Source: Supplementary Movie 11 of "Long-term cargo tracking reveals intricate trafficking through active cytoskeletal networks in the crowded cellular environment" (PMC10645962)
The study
The authors use interferometric scattering (iSCAT) microscopy, which detects scattered light without labels, to follow many intracellular cargos in living COS-7 cells (monkey kidney fibroblast line).

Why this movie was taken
It is an example of cargo behaviour followed over time in a small area of one cell. No drug treatment is mentioned for it. There are three side-by-side panels without labels. From their appearance they are probably: left, static-background-removed iSCAT, showing stationary and moving structures as bright or dark contrast; middle, time-differential iSCAT, in which objects moving directionally appear as paired bright and dark spots and stationary ones fade; right, fluorescence, most likely 20-nm fluorescent polystyrene beads taken up by the cell, though the marker is not stated for this movie. The printed clock runs from 0.0 to 29.9 s over 300 frames, about 0.1 s apart. The length of the scale bar is not given.

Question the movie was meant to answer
How do cargos move over time, and how are they positioned relative to neighbouring cargos?

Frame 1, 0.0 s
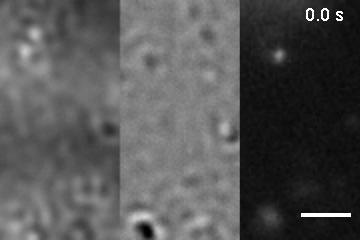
This is a small patch of cytoplasm in a living COS-7 cell, where membrane-bound cargos such as endosomes and lysosomes share crowded space with cytoskeletal filaments and other organelles. Kinesins normally carry such cargos toward microtubule plus ends and dynein toward minus ends, while myosins act on actin. Runs alternate with pauses when motors detach, opposing motors compete, or a filament crossing or neighbouring organelle blocks the way. Because iSCAT detects scattering from any dense structure, it can follow a cargo together with its unlabelled neighbours and ask whether they hinder, accompany or leave room for it.

At the start, the cargos are in mixed states. One near the right edge of the patch is probably moving, since a compact dark scatterer matches a bright–dark pair in the differential view. A stronger pair at the lower edge suggests a larger displacement or a stronger scatterer. By contrast, a close group of three bright scatterers in the upper left (an upper, a left and a dimmer lower one, each less than half a scale bar from the next) leaves little differential signal, so they are probably paused or tethered. A compact fluorescent spot lies beside them, probably a bead-loaded endosome or lysosome; a blurred one near the lower mover may be out of focus. One frame cannot establish paths, motors or cargo identity.

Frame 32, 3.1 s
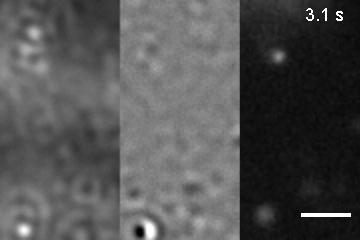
The cargo at the right edge makes a directed run and leaves this patch of cytoplasm within about 3 s. It covers roughly a quarter of the scale bar at a modest pace, slowing or pausing near 1.6 s when its differential signal weakens. A microtubule motor is a likely driver, but this short path cannot separate kinesin from dynein or exclude myosin.

The lower cargo hardly travels sideways, yet its scattering switches from bright to dark-centred and back, while its differential signal inverts. Because iSCAT contrast depends on height, the cargo is probably bobbing vertically, perhaps on a flexible tether or a tilted filament; reorientation or a changing neighbour could contribute. This revises my earlier suggestion of a large displacement. By 3.1 s a side-by-side differential pair and a slight matching shift of the blurred fluorescence indicate a small sideways step.

The upper-left cargos only jiggle, and the compact bead spot stays put, supporting tethering or confinement.

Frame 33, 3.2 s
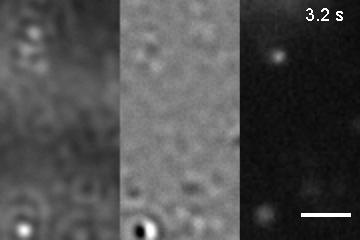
No cargo visibly changes its behaviour over this 0.1 s. The upper-left cargos and the compact fluorescent spot beside them hold their positions, as expected if they are tethered or confined, though so short an interval adds little evidence. The dimming of the whole scattering view is a brightness shift, not a change in the cytoplasm, because the cargos' arrangement and the differential signal stay essentially the same.

The lower cargo keeps the same side-by-side differential pair while its bright scattering centre barely moves. It is probably still making the small sideways step noted at 3.1 s, or the comparison interval still includes that step. One frame cannot tell a motor-driven step from a tethered swing.

A weak differential mark remains at the right border, so my earlier statement that the running cargo had left was too firm; it may be lingering at the edge.

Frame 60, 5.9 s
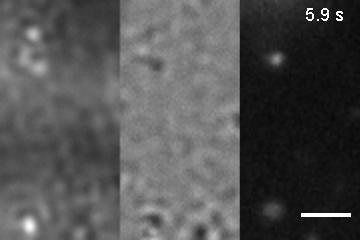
The lower cargo now creeps diagonally toward the interior of the patch. It advances about one-seventh of the scale bar in 2.7 s, and the blurred fluorescent spot shifts the same way, suggesting that this cargo carries the bead. This net drift weakens my idea of a cargo merely bobbing on a fixed tether. Its differential pair rotates from side-by-side to nearly lengthwise by 4.1 s, then becomes a dark-centred ring by 5.0 s, so sideways steps are probably mixed with height changes. Slow motor stepping against a load, or a moving filament, could produce this. The weak differential signal at 5.9 s may mark a pause, though both signals had just shifted.

A weaker neighbour beside it gives intermittent differential signals while staying roughly in place. The upper-left cargos stir briefly, quieten near 4.6 s, then stir again without dispersing; their bead shifts only slightly, consistent with confinement. Faint signals recur at the right border, but cannot be assigned confidently to the earlier runner.

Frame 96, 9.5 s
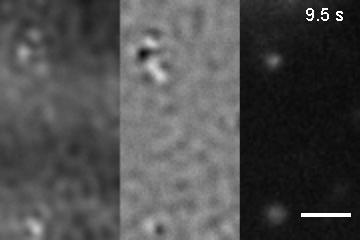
The upper-left cargos shift from quiet jiggling to stronger local rearrangement without leaving one another. From about 7.7 s the upper member loses roughly half of its scattering while the left and lower ones keep theirs, and by 9.5 s the group gives its strongest differential signal. Their positions change little in the scattering view, so the upper member's fading probably reflects a height change or rotation, as motors pull against tethers or neighbours jostle; a focus change would not easily dim one member alone. The late differential signal is harder to read, because that view compares successive averages of about a second and can register a displacement before the scattering view does. Their bead dims and drifts by about one-fifteenth of the scale bar, still within the group, so confinement is loose rather than rigid.

The lower cargo does not sustain its inward creep and instead swings sideways, along the lower edge of the patch. Its scattering and its blurred bead signal both shift by roughly one-tenth of the scale bar, while the scattering fluctuates and dims briefly near 8.5 s. Moving in step, the two probably belong to one cargo or to attached neighbours. A flexible tether or opposing motors could explain the change of direction.

A scatterer at the right border becomes active near 8.9 s, then quietens; its identity is unclear.

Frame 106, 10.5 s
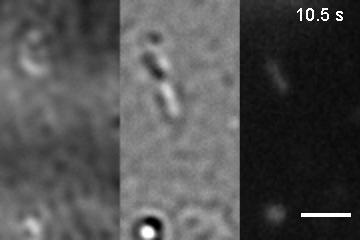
The bead-loaded cargo, the left member of the upper-left group, stops jiggling and starts a run toward the patch interior. Its scattering begins to slide at about 10.4 s, moving roughly one-sixth of a scale bar toward the lower member by 10.5 s, while the upper and lower members hold their places. A motor has probably engaged a filament, or a tether has yielded. The bead's fluorescence dims and draws out into a streak roughly two-thirds of a scale bar long. Because each fluorescence frame averages about a second, a streak of this length is what a compact bead would leave at this speed, so it gives no evidence that the membrane is being pulled into a tubule. The differential streak follows the same line and reaches farther ahead only because that view also takes in the following second.

The lower cargo's differential signal strengthens into a bright centre with a dark rim by 10.0 s, then becomes a diagonal pair as its scattering shifts slightly. Its blurred bead barely moves, suggesting mainly a height change followed by a small sideways step.

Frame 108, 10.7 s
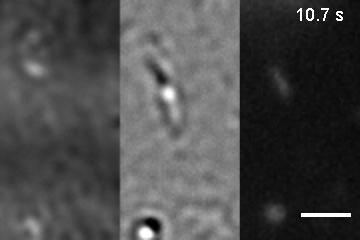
The bead-loaded cargo moves as a compact body, leaving its old place in the upper-left group and passing close to the lower member. Its scattering advances about one-tenth of a scale bar in 0.2 s and stays compact, while its fluorescent streak moves forward about one-sixth of a scale bar with little change in length, as expected for a bead blurred by steady travel. The farther reach of the differential streak reflects positions the cargo is about to occupy and does not show a separate front pulling away from a rear. Motor-driven transport along a filament is the likely cause, but neither the motor nor the track is visible.

The upper member still sits in place, although its scattering is weak. The lower member of the group does not join the movement, so a run can begin from among close neighbours without dragging all of them along.

The lower cargo's scattering dims slightly, while its differential pair and blurred bead barely change, so it makes no clear move.

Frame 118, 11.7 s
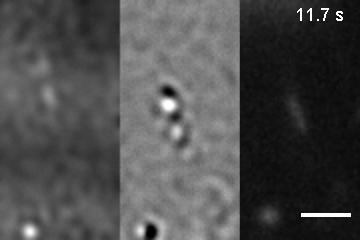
A second cargo sets off along the bead-loaded cargo's path, so two cargos now leave the group in succession. The leader advances about two-thirds of a scale bar in 1 s, its fluorescent streak keeping pace. From about 11.1 s the upper member of the group slides out behind it along nearly the same curve, a little over half a scale bar to the rear; this is why the moving scatterer looks stretched from 11.3 to 11.6 s. The second cargo's scattering then becomes too faint to follow, perhaps because of a height change or overlap with the group's remaining member. A shared track with separate motors could explain the succession; so could a slack link through which the leader pulls its neighbour away.

The lower member of the group stays where it was, as the patch left behind. From 11.4 s the differential signal separates into two bright centres about half a scale bar apart, which fits two bodies in line rather than one lengthening tubule.

The lower cargo's scattering brightens and compacts by 11.2 s, its differential pair turns side-by-side, and its bead shifts about one-eighth of a scale bar, indicating a small sideways step with a probable height change.

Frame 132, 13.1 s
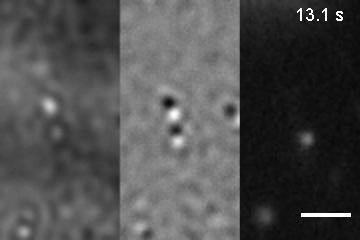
The travelling cargos brake after a run of more than a scale bar. The leader covers about another two-thirds of a scale bar over this interval, but its pace falls steadily after 12.3 s and it has almost stopped by 13.1 s. From 12.1 s a second body is resolved behind it, about half a scale bar to the rear, and it slows at nearly the same time. This follower is probably the group's former upper member, although it could not be followed through the preceding half second, so a body separating from the leader is also possible. Meanwhile the fluorescent streak shortens from its rear into a compact spot that moves with the leader, as the averaged image of a slowing bead should; the follower carries little or no bead. Motors meeting an obstacle could slow both bodies together, and a physical link or a shared track could preserve their spacing.

The lower cargo steps about one-eighth of a scale bar sideways, shows a dark-centred ring suggesting a height change, then quietens as its scattering dims.

Near the right border, a cargo enters or becomes active from 12.2 s.

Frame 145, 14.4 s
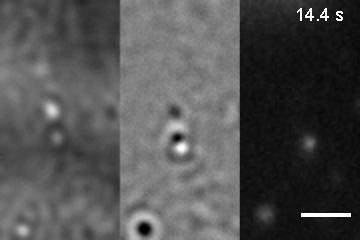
The convoy halts briefly and then creeps on. From about 13.2 to 13.8 s both cargos hardly move, then each advances slowly again, so that over the interval each gains only about one-tenth of a scale bar, the bead keeping pace with the leader. Fast transport has therefore given way to movement many times slower, as if the motors were working against a heavier load, a crossing filament or crowded neighbours. The spacing between the two stays near half a scale bar throughout the slowdown and restart, which fits a loose link or similar resistance along one track. From 14.0 s the follower's differential pair fades, but its scattering body keeps edging forward and stays bright, so it has neither stopped nor vanished yet.

The lower cargo's scattering nearly disappears at 13.8–14.0 s and then returns in almost the same place, while its differential centre inverts and its bead stays put. It probably shifted in height and came back, as a tether would allow.

The right-border cargo does enter the patch: a dark body edges inward by about one-eighth of a scale bar, then quietens.

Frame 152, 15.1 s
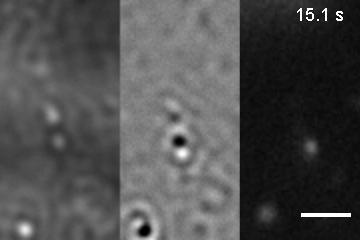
The two cargos keep creeping in line. The follower advances about one-twelfth to one-ninth of a scale bar in 0.7 s, while the leader and its bead advance about one-tenth, so the gap of a little over half a scale bar holds. A loose link, or two cargos meeting similar resistance on one track, would fit. Such slow, steady progress is probably motor-driven movement against drag in crowded cytoplasm, but the motor cannot be identified.

The follower's scattering dims and lengthens slightly along the path, while a faint bright differential signal appears behind it from 14.8 s. It is probably changing height or orientation, or beginning to swing backward, since the lower cargo brightens over the same period, which argues against uniform dimming.

The lower cargo's differential ring becomes lopsided from 14.8 s as it brightens, suggesting mainly a height change with only a very small sideways shift. The dark cargo at the right border fades nearly in place, perhaps by changing height.

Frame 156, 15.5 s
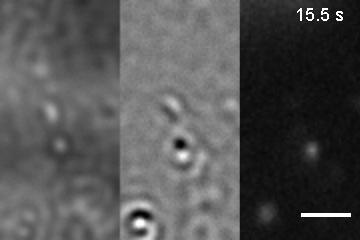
The follower stalls and probably slips back slightly while the leader keeps creeping, so the convoy's gap widens by about one-eighth of a scale bar in 0.4 s. The leader advances about one-twelfth of a scale bar and its bead shifts the same way, whereas the follower's scattering retreats marginally. The follower's differential pair has its bright side rearward, opposite to the leader's, and turns obliquely from 15.3 s, suggesting a small backward and sideways swing or rotation. This shows that my steady-creep reading at 15.1 s was short-lived. It argues against a rigid link; an elastic one, or independent motors of which the follower's has detached or met opposition, still fits.

The lower cargo's scattering collapses almost completely by 15.5 s, and its differential centre inverts from dark to bright, while its bead barely moves. The collapse is local, so a reversible height change remains likely.

The dark cargo near the right border becomes slightly clearer again, consistent with having changed height rather than left.

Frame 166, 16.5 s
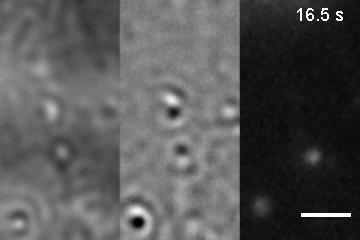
The convoy is coming apart: the leader keeps creeping forward while the follower slips slightly back along the path. The leader advances about one-seventh of a scale bar in 1 s with its bead keeping pace, whereas the follower retreats by roughly one-twentieth, so their gap widens by nearly one-fifth. The follower's differential pair strengthens with its bright side still rearward and turns more lengthwise, making a real reversal more convincing than at 15.5 s. A link that stays short and stiff is now unlikely. Separate motors fit better, with the follower's perhaps released to recoil or outpulled by opposing ones, though a stretchy tether is not excluded.

A third traveller approaches the leader from ahead. Its very faint fluorescent spot has moved in from near the lower right of the patch and closes on the leader at about one-sixth of a scale bar per second, slightly to one side of its path, with weak differential marks alongside. It is probably a lightly loaded cargo going the opposite way.

The lower cargo makes more than a height change. Its bead drifts steadily by about one-sixth of a scale bar, roughly opposite to the leader's direction, while its scattering recovers and its differential pair fades by 16.2–16.3 s, then returns inverted. It is probably being pulled sideways as it changes height.

The right-border cargo remains active without clear net travel.

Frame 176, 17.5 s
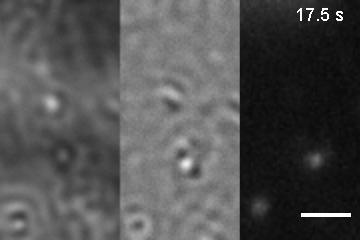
The leader meets oncoming traffic and slows. The faint bead seen ahead of it draws level at about 17 s, roughly one-third of a scale bar to the side, and is beginning to pass behind it by 17.5 s. Over this second the leader and its bead gain less than one-tenth of a scale bar, about half their previous pace, without being turned back. The two cargos probably run on neighbouring filaments, or on opposite sides of one, and may hinder each other; the coincidence in time does not prove it.

The follower makes a sustained retreat, so the separation looks less like a brief slip and more like opposed transport. It backs up by about one-eighth of a scale bar at a fairly even pace while its scattering body rounds up, and the gap widens by about one-fifth. Opposing motors may dominate on it, although slow relaxation of a stretched tether could also pull it back. Its fading differential signal suggests that a rotation or height change is subsiding.

The leader's bright scattering centre fades as its differential signal gains a strong bright core, so it is probably changing height, although overlap with the passing cargo could contribute.

The lower cargo settles: its differential signal persists until 17.0 s and then collapses, while its bead barely moves. The right-border cargo stirs strongly until 16.8 s, then shifts outward to the edge and fades, probably leaving the patch.

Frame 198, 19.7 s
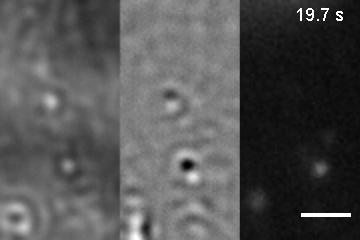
The follower's retreat ends here while the leader keeps travelling, so sustained opposed transport, which I favoured at 17.5 s, is not supported. The follower moves only about one-thirtieth of a scale bar; its differential signal almost vanishes at 18.2 s, then returns and inverts as its scattering dims and recovers. It is probably bobbing in place, tethered or with balanced motors. The leader and its bead advance about one-fifth of a scale bar in 2.2 s, widening the gap by one-quarter. Its compact bright scattering returns as its differential core turns dark, which fits its earlier height change reversing.

The faint oncoming bead completes its pass: it emerges behind the leader from about 17.9 s and keeps going, so that by 19.7 s it is more than half a scale bar away. It kept its direction through the encounter, and the leader recovers its former pace after about 18.3 s. Two cargos can therefore pass closely here without stopping each other, probably because they use separate tracks.

The lower cargo's calm was also brief. Its differential signal peaks near 19.0–19.3 s as its scattering fades and re-forms as a dark-centred ring. Its dimming bead moves about one-eighth of a scale bar into the patch, mostly after 18.6 s, suggesting a renewed pull plus a height change.

The right border stays quiet, supporting that cargo's departure.

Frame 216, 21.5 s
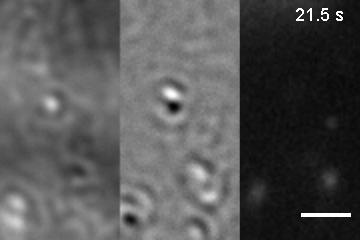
The leader breaks from its slow creep and speeds up. After hardly moving until 20.3 s, its bead advances about one-quarter of a scale bar by 21.5 s, at least twice its recent pace. Its scattering fades near 20.9 s and re-forms dark while its differential core turns from dark to paired bright spots, so it is probably changing height along a tilted or crossing filament.

The follower backs up slightly by 20.0–20.3 s, then returns forward by about one-tenth of a scale bar as its differential pair inverts. This supports a tether or balanced motors, and the gap still widens.

The faint fluorescent spot sharpens and moves about one-quarter of a scale bar away from the leader's heading, supporting a separate lightly loaded cargo. Opposing motors or oppositely oriented filaments could explain such traffic.

The lower cargo's bead drifts another one-seventh inward. Its ring becomes two stacked lobes, perhaps from reorientation or a neighbour becoming resolvable, and its differential signal quietens after 20.9 s.

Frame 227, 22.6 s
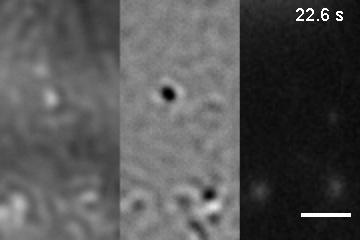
The leader keeps moving but does not hold its burst. Its bead advances about one-sixth to one-fifth of a scale bar in 1.1 s, somewhat slower than before. Its dark scattering fades by 22.2 s, and a bright body forms ahead, while the paired bright differential spots become a dark–bright pair. That jump exceeds the bead's travel, so the leader is probably changing height or orientation again; a nearby organelle becoming visible could contribute. Smaller differential spots beside it may be neighbours it jostles.

The follower reverses again, backing up about one-eighth of a scale bar, mostly after 22.0 s. Its scattering dims and its differential pair becomes one dark core, suggesting added vertical movement. Repeated reversals fit an elastic tether or competing motors.

The lower cargo's stacked lobes rearrange while its bead creeps only slightly, favouring reorientation or a shifting neighbour. The faint bead dims but moves about one-tenth of a scale bar farther away from the leader's heading, supporting independent movement.

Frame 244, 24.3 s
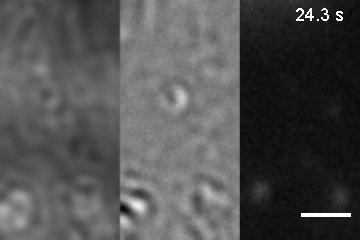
The follower stops reversing along its path and mainly changes height. Its bright scattering fades by 23.4 s and returns as a dark-centred ring in almost the same place, while its differential core stays dark until 24.0 s, then weakens to a bright crescent. This fits a cargo swinging vertically on a tether, although rotation could contribute.

The leader barely moves until about 23.2 s, then resumes creeping; its bead gains nearly one-fifth of a scale bar by 24.3 s, widening the gap again. The bright body that appeared ahead gives way to a dimmer, dark-topped structure, and the differential signal breaks into several spots before weakening. The leader is probably still tilting or changing height among neighbours.

The lower cargo becomes highly active without carrying its bead away. Its differential ring peaks near 23.2–23.4 s, then splits and becomes slanted bands as its lobes regroup, suggesting a height change followed by rotation or a neighbour pushing past. The faint bead dims but drifts about one-seventh of a scale bar farther away.

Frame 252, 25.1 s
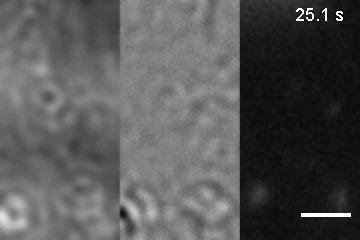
The follower comes to rest. Its differential crescent shrinks and is almost gone by 25.0 s, while its dark-centred scattering ring sharpens in place, so the vertical swing described at 24.3 s has probably ended at a new height or orientation. A tether or balanced motors could hold it there. The whole scattering view brightens, so some of the sharpening is not biological.

The lower cargo stays active. Its slanted differential bands collapse by 24.6 s into a dark core with curved bands around it, and its scattering lobes regroup into a ring that shifts toward the patch edge. Its bead moves roughly one-eleventh of a scale bar the same way, reversing some of its earlier inward drift, as recoil or an opposing motor might produce.

The leader's creep pauses, since its bead hardly moves. From 25.0 s its differential signal breaks into several spots within a rim as its scattering becomes a lobed cluster, suggesting rotation, a height change or jostled neighbours. The faint bead roughly holds its position, so its drift has paused too.

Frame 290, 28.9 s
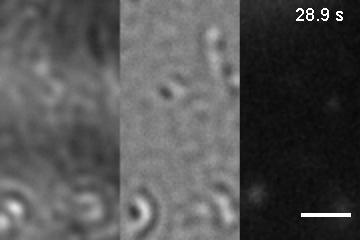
The follower's rest was brief. Its differential signal returns by 25.7 s and changes form repeatedly, while its dark-centred ring backs up slowly by roughly one-eighth of a scale bar and collapses by 28.9 s. A tether or competing motors probably still hold it as it rotates or changes height.

An elongated scatterer near the upper right slides inward from the patch edge after 26.4 s. It advances about one-third of a scale bar by 28.9 s, with a chain of differential spots along its path. It could be a tubular organelle, such as a small mitochondrion, or several cargos on one track.

The lower cargo alternates calm and bursts: quiet at 25.7 s, strongly active at 27.0–27.6 s, weaker at 28.3 s, then inverted. Its bead stays put, favouring height changes.

The leader's bead edges forward and nearly fades, perhaps by defocus or bleaching. The nearby bright body lies noticeably aside, so my assigning it to the leader is uncertain. The faint bead resumes drifting away, about one-ninth of a scale bar.

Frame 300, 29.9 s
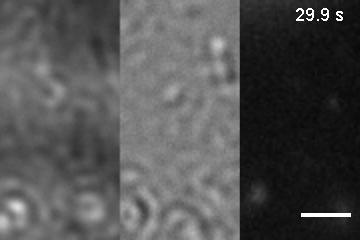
The follower is held rather than settled: its differential pair weakens and inverts by 29.4–29.6 s, then nearly disappears, while its scattering re-forms as a hook close to where it had collapsed. This reversible change fits renewed height change or rotation on a tether, perhaps with a very small forward return.

The elongated scatterer keeps sliding along its path at a fairly even pace. Its trailing differential mark advances about one-fifth of a scale bar and its leading mark about half as far, so the rear is catching up a little. One tubular organelle that shortens or tilts as it is transported would fit, as would a linked group bunching up.

The lower cargo's differential signal nearly vanishes by 29.4 s and returns with changed polarity by 29.9 s, but its lobes and bead barely move, again favouring vertical motion. The bright body near the leader flares until 29.4 s, then calms as its scattering rounds up; new arcs beside it suggest a neighbour stirring at the lower edge. Both the leader's dim bead and the faint bead hold position. The patch thus ends with sustained travel beside confined, restless cargos.

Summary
In this patch of COS-7 cytoplasm, cargos alternate between directed runs and confined motion, probably as motors, tethers and neighbours pull against one another. Until about 10.3 s, three upper-left cargos jiggle and rearrange without dispersing. At about 10.4 s the bead-carrying left member leaves, and from about 11.1 s the upper member slides out along the same curve; the lower member stays behind. The leader runs at about two-thirds of a scale bar per second and brakes by about 13 s. Its fluorescence is drawn into a streak, but each frame averages about a second, so this is motion blur and no sign of a stretched membrane. From 12.1 s two bodies travel in line about half a scale bar apart; the second is probably the former upper neighbour. After about 15 s the leader creeps on with pauses and a burst near 21 s, while the follower retreats, then reverses repeatedly and stays confined. Near 17 s a faintly loaded cargo passes the leader going the other way. The lower cargo's scattering flickers and inverts throughout, probably from height changes. The blurred bead beside it moves in step with it and makes slow net progress inward, so the two are probably one cargo or attached neighbours, although the bead's offset differs from the leader's. From 26.4 s an elongated structure slides in along the right side.

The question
The movie answers partly. Cargo motion is intermittent: confinement (to about 10.3 s), a fast run (10.4 to about 13 s), then much slower creep with pauses. Positioning relative to neighbours also changes. The bead-carrying cargo starts among close neighbours, travels in line with a follower (15.1 s, gap a little over half a scale bar), then separates from it; by 21.5 s the gap is nearly one and a half scale bars. Cargos can therefore move together for seconds without staying together, and can pass one another closely in opposite directions. This fits shared or neighbouring tracks, or an elastic link between leader and follower. Opposing motors alone can produce runs, pauses and reversals of vesicles in a purified system (PMC10662051). The movie shows no filaments, motors or absolute heights, so it cannot say what holds or moves these cargos, and one patch cannot show how common this is.

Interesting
First, two neighbours leave the upper-left group within about 0.7 s of each other and by the same route, after the upper one has lost half its scattering (from 7.7 s), while a third stays. A link between the two, or a newly available filament, may have released them. The succession is clear, but the second cargo is lost from view at about 11.7–12.0 s, and the cause is a guess. Labelling microtubules and both cargos, with acute dynein or kinesin inhibition, would test it.

Second, the follower and lower cargo repeatedly lose, invert or regain contrast with little lateral travel (lower cargo at 13.8–14.0 and 15.5 s; follower at 22.0–24.3 s). Tethered vertical swinging is likely, and rotation or overlapping neighbours are possible. Three-dimensional tracking of the beads, before and after depolymerizing actin or microtubules, could separate these.

Third, a faint bead moves in from the lower right after about 12 s, passes the leader at about 17 s roughly one-third of a scale bar to the side, and travels on the opposite way until the end. The leader slows to about half its pace at 16.5–18.0 s and then recovers, which may be mutual hindrance or coincidence. Oppositely directed motors or oppositely oriented filaments could explain the traffic. Imaging microtubule plus ends with EB1 alongside the beads would distinguish them, and many passing events aligned in time would show whether cargos slow each other.

